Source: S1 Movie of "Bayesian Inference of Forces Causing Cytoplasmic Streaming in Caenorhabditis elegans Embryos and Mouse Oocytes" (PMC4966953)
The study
The authors measure how the cytoplasm moves in one-cell C. elegans embryos and in mouse oocytes, using particle image velocimetry on live movies, and combine these measurements with a hydrodynamic simulation to infer where and how strongly force is generated at the cell cortex.

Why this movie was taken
It is the raw example of cytoplasmic movement in the C. elegans embryo at the one-cell stage. Yolk granules, which are spread through the cytoplasm, are labelled with VIT-2::GFP and appear as bright spots on a dark background (greyscale, single panel). The granules serve as tracers of cytoplasmic movement. No treatment or gene knockdown is mentioned. The printed clock runs from 0 to 424 s over 213 frames, so about 2 s per frame. Scale bar 10 µm. The microscope used for this movie, and which end of the embryo is anterior, are not stated in its caption.

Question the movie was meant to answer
How does the cytoplasm, followed by its yolk granules, move near the cell cortex and in the cell centre, in which directions, and when?

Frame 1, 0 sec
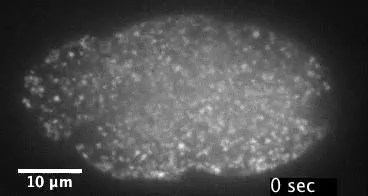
This is a one-cell C. elegans embryo, about 48 µm long, whose cytoplasm is packed with yolk granules. VIT-2::GFP marks the yolk protein vitellogenin, so each granule is a passive tracer of the fluid around it. Beneath the membrane lies a contractile cortex of actin and non-muscle myosin II. From other work, after fertilization a cue from the sperm centrosome weakens contractility at the future posterior. The actomyosin network then flows toward the anterior, carrying anterior PAR proteins with it. The moving cortex drags the adjacent cytoplasm, and because the cell is closed, fluid must return through the centre toward the posterior. The experiment asks whether granule motion shows this pattern, and what cortical forces would explain it.

The cortex already appears to be under tension: the surface folds inward on both sides near one end and again midway along one flank, while the opposite end is smoother. Such ruffles suggest the polarity-establishment phase, with the smoother end probably posterior, though a single frame cannot settle the axis. Granules fill both periphery and interior, so both possible streams can be tracked. No pronucleus is clearly resolved, and flow direction and speed cannot yet be judged.

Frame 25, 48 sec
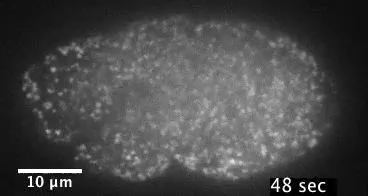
The posterior half of the zygote circulates strongly, in the pattern expected of polarity-establishment flow. VIT-2::GFP granules stream through the cell centre away from the ruffled end at about 0.18 µm/s. Beneath the cortex they run the other way, toward the ruffled end, at about 0.1-0.13 µm/s on the furrowed flank and nearer 0.05 µm/s on the opposite one. The direction reverses about 5-6 µm beneath the furrowed flank, while granules in the ruffled end barely drift. This supports the smoother end as posterior and fits an actomyosin cortex dragging adjacent fluid anteriorly, with return flow through the centre, although myosin itself is not labelled.

The shallow fold deepens into a sharp notch and moves about 3 µm anteriorly, while the folds nearer the anterior end soften. It is probably the pseudocleavage furrow, which forms where the contractile anterior cortex meets the relaxed posterior (PMC5117871). Cytokinesis is unlikely, because the notch is one-sided and migrating with the flow.

A granule-poor patch has become clearer in the anterior interior. It may be the maternal pronucleus excluding yolk, but its edge is too indistinct to be sure.

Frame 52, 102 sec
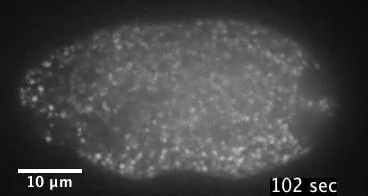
The flank furrow relaxes while the streaming continues, so the cortex keeps driving flow without a deep ingression. In the posterior half, central VIT-2::GFP granules still move posteriorly at about 0.15 µm/s, and those beneath the furrowed flank move anteriorly at about 0.1 µm/s, more slowly beneath the opposite flank. The anterior half stays nearly still, which suggests that the cortex generates most of the flow behind the furrow.

The notch stays sharp until about 76 s, shifting about 1 µm anteriorly, then flattens over the next 26 s into a broad, shallow dip. This reversal strengthens the pseudocleavage reading: an ingression that never divides the cell. In other *C. elegans* zygotes such furrows relax as the pronuclei meet (PMC2323969), but no meeting is resolved here, so this may instead be a local lapse in contraction.

From about 70-76 s, the posterior pole develops two granule-free bays, each about 5 µm across, flanking a narrow strand of granules that still reaches the tip. The outline of the pole hardly changes around them, so cytoplasm there probably excludes yolk; retraction of the surface from the eggshell is less likely. Without membrane or nuclear markers, the bays cannot be called pronuclei or asters.

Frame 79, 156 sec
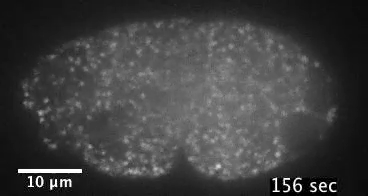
The cortex contracts again on the same flank, about 5 µm posterior to the old dip, so this is a second ingression and not the first one reopening. From about 112 s a new notch forms, deepens mostly by 138 s to roughly 4 µm, and moves about 1.5 µm anteriorly as it narrows. Repeated one-sided ingression still fits pseudocleavage, probably driven by pulses of actomyosin contraction.

Streaming persists, though the central stream is slowing. VIT-2::GFP granules in the centre of the posterior half move posteriorly at about 0.1-0.13 µm/s, while granules beneath the cortex behind the furrow still move anteriorly at about 0.1-0.13 µm/s. The direction reverses roughly 5 µm beneath that cortex, and the flow fades at the furrow, with little drift ahead of it. The anterior stream and the furrow therefore meet where contractile and relaxed cortex probably join.

At the posterior pole, the bay toward the furrowed flank becomes a rounded, granule-poor area about 6 µm across, lined by granules toward the cell interior. The other bay stays granule-poor, with a few granules along its outer margin. Either could hold the paternal pronucleus excluding yolk, but a nuclear marker would be needed to tell.

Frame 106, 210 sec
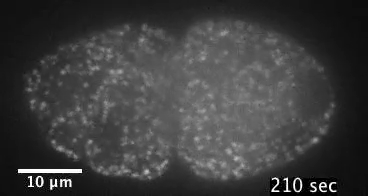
The contractile band now constricts both flanks, so the pseudocleavage furrow probably forms a ring or partial ring, not the one-sided fold of my earlier notes. A shallow dip appears opposite the original notch by about 164-174 s and deepens mostly after 184 s, reaching about 3 µm. The older notch narrows and shifts roughly 1 µm anteriorly. The waist is now about 18 µm wide, with cytoplasm still continuous through it. Two-sidedness alone would also fit cytokinesis, but no spindle-like granule-free zone is evident, so pseudocleavage remains likelier.

Streaming weakens but still runs in both directions: VIT-2::GFP granules move posteriorly through the centre of the posterior half at about 0.1 µm/s and anteriorly beneath both flanks at about 0.06-0.07 µm/s.

The posterior bay toward the furrowed flank refills from about 184 s: granules spread along the cortex from the pole, then fill in behind. The other bay persists and rounds into a granule-poor disc about 5-6 µm across that touches the pole by about 202 s, which makes it the better candidate for the paternal pronucleus.

The anterior granule-poor patch persists and moves perhaps 1 µm posteriorly, compatible with a maternal pronucleus. A fold sharpens near it, suggesting continued anterior contractility.

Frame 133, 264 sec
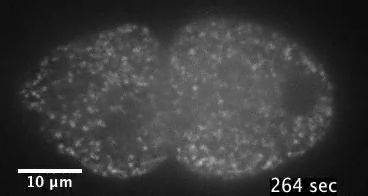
The paternal pronucleus is probably now leaving the posterior cortex. The granule-poor disc that touched the posterior pole at 210 s becomes a clear disc by about 236-246 s, roughly 5-6 µm across, and VIT-2::GFP granules then fill the space between it and the cortex. It drifts about 2 µm anteriorly, at roughly 0.04 µm/s. A rounded, moving, yolk-excluding body fits a pronucleus well, and its position strengthens the axis assignment, though no nuclear marker confirms it.

Streaming is dying down. Central granules between the waist and this disc still move posteriorly, but only at about 0.05-0.08 µm/s, and those beneath the furrowed flank move anteriorly at only about 0.02 µm/s, so the cortex is driving less flow. The disc advances against what remains of the central stream, so it is not simply carried by it.

The pseudocleavage furrow persists on both flanks. One side deepens and moves roughly 2 µm anteriorly while the other barely shifts, so contractility is probably uneven around the ring. Anteriorly, the flank fold smooths out as the pole narrows to a granule-filled tip, probably reflecting continued anterior cortical tension.

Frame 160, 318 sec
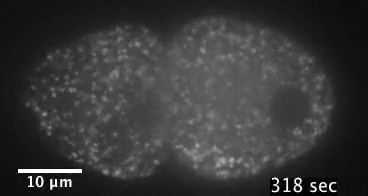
The paternal pronucleus is moving farther from the posterior cortex, strengthening that identification. Its yolk-free disc now has a sharp edge, is about 6 µm across, and has shifted roughly 1.5 µm anteriorly and 1.5 µm sideways toward the cell axis, with a wider layer of VIT-2::GFP granules behind it. In other *C. elegans* zygotes, forces on its two microtubule asters carry it slowly anteriorly while the maternal pronucleus creeps posteriorly (PMC5838244). Some of the sharper edge may come from focus.

A diffuse granule-poor patch in the anterior half reaches the waist, about 3-4 µm posterior to its position at 264 s and about 3 µm closer to the cell axis. It may be the maternal pronucleus migrating toward its partner, but its boundary remains unresolved.

The return stream through the centre has nearly stopped: granules there slow from about 0.05 µm/s to no measurable drift by 300-318 s. Beneath the cortex, only one flank still shows slow anterior movement, about 0.05 µm/s. The cortical drive for streaming has therefore largely faded, although the furrow has not.

The pseudocleavage furrow stalls: both ingressions persist, their positions nearly fixed and the waist still about 17 µm wide. The anterior pole loses its narrow tip, so tension there may be easing.

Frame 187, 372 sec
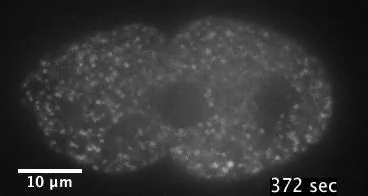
The maternal pronucleus is migrating through the constricted waist toward its partner. Its yolk-free disc now has a resolvable edge and is about 7 µm across, which settles much of my earlier doubt. It creeps about 1 µm until 344 s, then covers 4-5 µm by 372 s, at roughly 0.16 µm/s. In other *C. elegans* zygotes, slow migration gives way to a fast phase when dynein pulls the maternal pronucleus along microtubules from the paternal asters (PMC5838244). That probably applies here: the central stream had already faded, so bulk flow is unlikely to carry it, although microtubules are unlabelled.

The paternal pronucleus advances only about 2-2.5 µm anteriorly, so the maternal one closes most of the gap; they remain about 15 µm apart, centre to centre. The paternal boundary blurs and elongates, perhaps through defocus or yolk-poor asters beside it.

The pseudocleavage furrow begins relaxing on both flanks. One ingression becomes about 1 µm shallower by 340 s, the other by a similar amount mainly after 350 s, and the waist widens by about 1.5 µm. Regression before the pronuclei meet argues further against cytokinesis. VIT-2::GFP granules beneath one flank drift anteriorly at about 0.03-0.05 µm/s, so weak cortical flow may continue there, or the moving pronucleus may be displacing fluid.

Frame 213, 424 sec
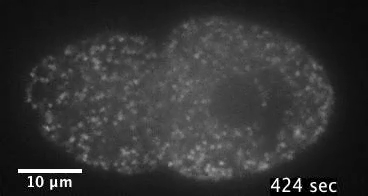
The pronuclei are meeting in the posterior half of the zygote. The maternal one travels about 7 µm between 372 and 398 s, at roughly 0.27 µm/s, faster than before, then slows sharply after 406 s as it reaches its nearly stationary partner. This acceleration and arrest fit dynein-driven transport along paternal microtubules. VIT-2::GFP granules caught ahead of it are squeezed into a thin strand at 398-406 s, which is sparse by 424 s, while others fill its wake. Membrane contact itself is not resolved.

The paternal yolk-free region stays elongated across the cell axis even when its partner's edge is sharp, so defocus alone is unlikely; asters probably exclude yolk beside the nucleus.

A bright granule beneath the cortex shifts slightly posteriorly, then back, with under 1 µm net displacement, so streaming there is weak. Beneath the opposite flank, granules drift anteriorly at about 0.05 µm/s. Neither matches the fast posterior movement of the pronucleus, which is therefore not simply carried by cortical streaming.

The furrow changes unevenly: one ingression flattens to about 2 µm, while the opposite notch deepens again by about 1 µm and moves roughly 2 µm anteriorly. Local contractility therefore probably outlasts the nuclear approach on that flank.

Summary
This *C. elegans* zygote polarizes and then brings its pronuclei together. From other work, actomyosin flows anteriorly beneath the membrane, dragging adjacent fluid, which returns through the cell centre (PMC7848089). The smoother end is inferred to be posterior, supported by the later appearance of the paternal pronucleus there. VIT-2::GFP granules circulate in this pattern from the start, mainly in the posterior half, and the stream fades gradually, almost stopping in the centre by about 300 s. A one-sided furrow deepens by 48 s and flattens by 102 s; a second forms about 5 µm farther posterior from 112 s, and both flanks are constricted by 210 s. It never divides the cell, so it is probably pseudocleavage. A yolk-free disc, probably the paternal pronucleus, separates from the posterior cortex by about 236-246 s. The maternal pronucleus passes the waist and accelerates from about 0.16 µm/s before 372 s to 0.27 µm/s by 398 s, then slows after 406 s beside its partner, as expected of dynein-driven transport (PMC5838244). Both ingressions shallow between 320 and 370 s; then one flattens further while the other deepens again by 424 s.

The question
The movie answers it well for this plane. In the posterior half, granules beneath the cortex move anteriorly and central ones posteriorly, reversing about 5-6 µm beneath the furrowed flank in the first minutes. The central stream is fastest at the start, about 0.18 µm/s at 0-48 s, and slows to about 0.15 at 48-102 s, 0.1 at 156-210 s, 0.05-0.08 at 210-264 s, and no measurable drift at 300-318 s. Its true peak may precede the movie. Cortical granules behind the furrow move at about 0.1-0.13 µm/s until roughly 150 s, then slow to about 0.02 µm/s by 210-264 s; the opposite flank is slower, about 0.05 µm/s. The anterior half hardly streams. Weak anterior drift remains beneath a flank after 264 s. Central movement after about 320 s is mainly pronuclear migration and the granules it displaces, so it should not be read as return flow. Granules leave focus, so flow out of this plane is unknown.

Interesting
1. The furrow flattens, re-forms at a more posterior site, and later relaxes on one flank while deepening on the other (102, 112-156, 424 s), and cortical flow is about twice as fast on the first furrowed flank. Contractility may be pulsatile and differ around the circumference. I am confident of the shape changes but not the cause; a furrow tilted out of the focal plane could contribute. Volumetric imaging of labelled myosin II and membrane would test this.

2. Two granule-free bays flank a granule strand at the posterior pole from about 76 s. One refills from 184 s; the other becomes the probable paternal pronucleus. The pole's outline hardly changes, so yolk exclusion by the pronucleus or its asters is likelier than cortical retraction, but what occupied the bay that refilled is unclear. Membrane, histone and tubulin markers would distinguish them.

3. The paternal yolk-free region elongates across the cell axis by 424 s, while granules between the pronuclei become sparse. Asters probably exclude yolk, and the arriving pronucleus probably squeezes granules aside. My confidence is moderate. Imaging tubulin with VIT-2, then acutely depolymerizing microtubules, would test whether the yolk-free zone depends on asters.

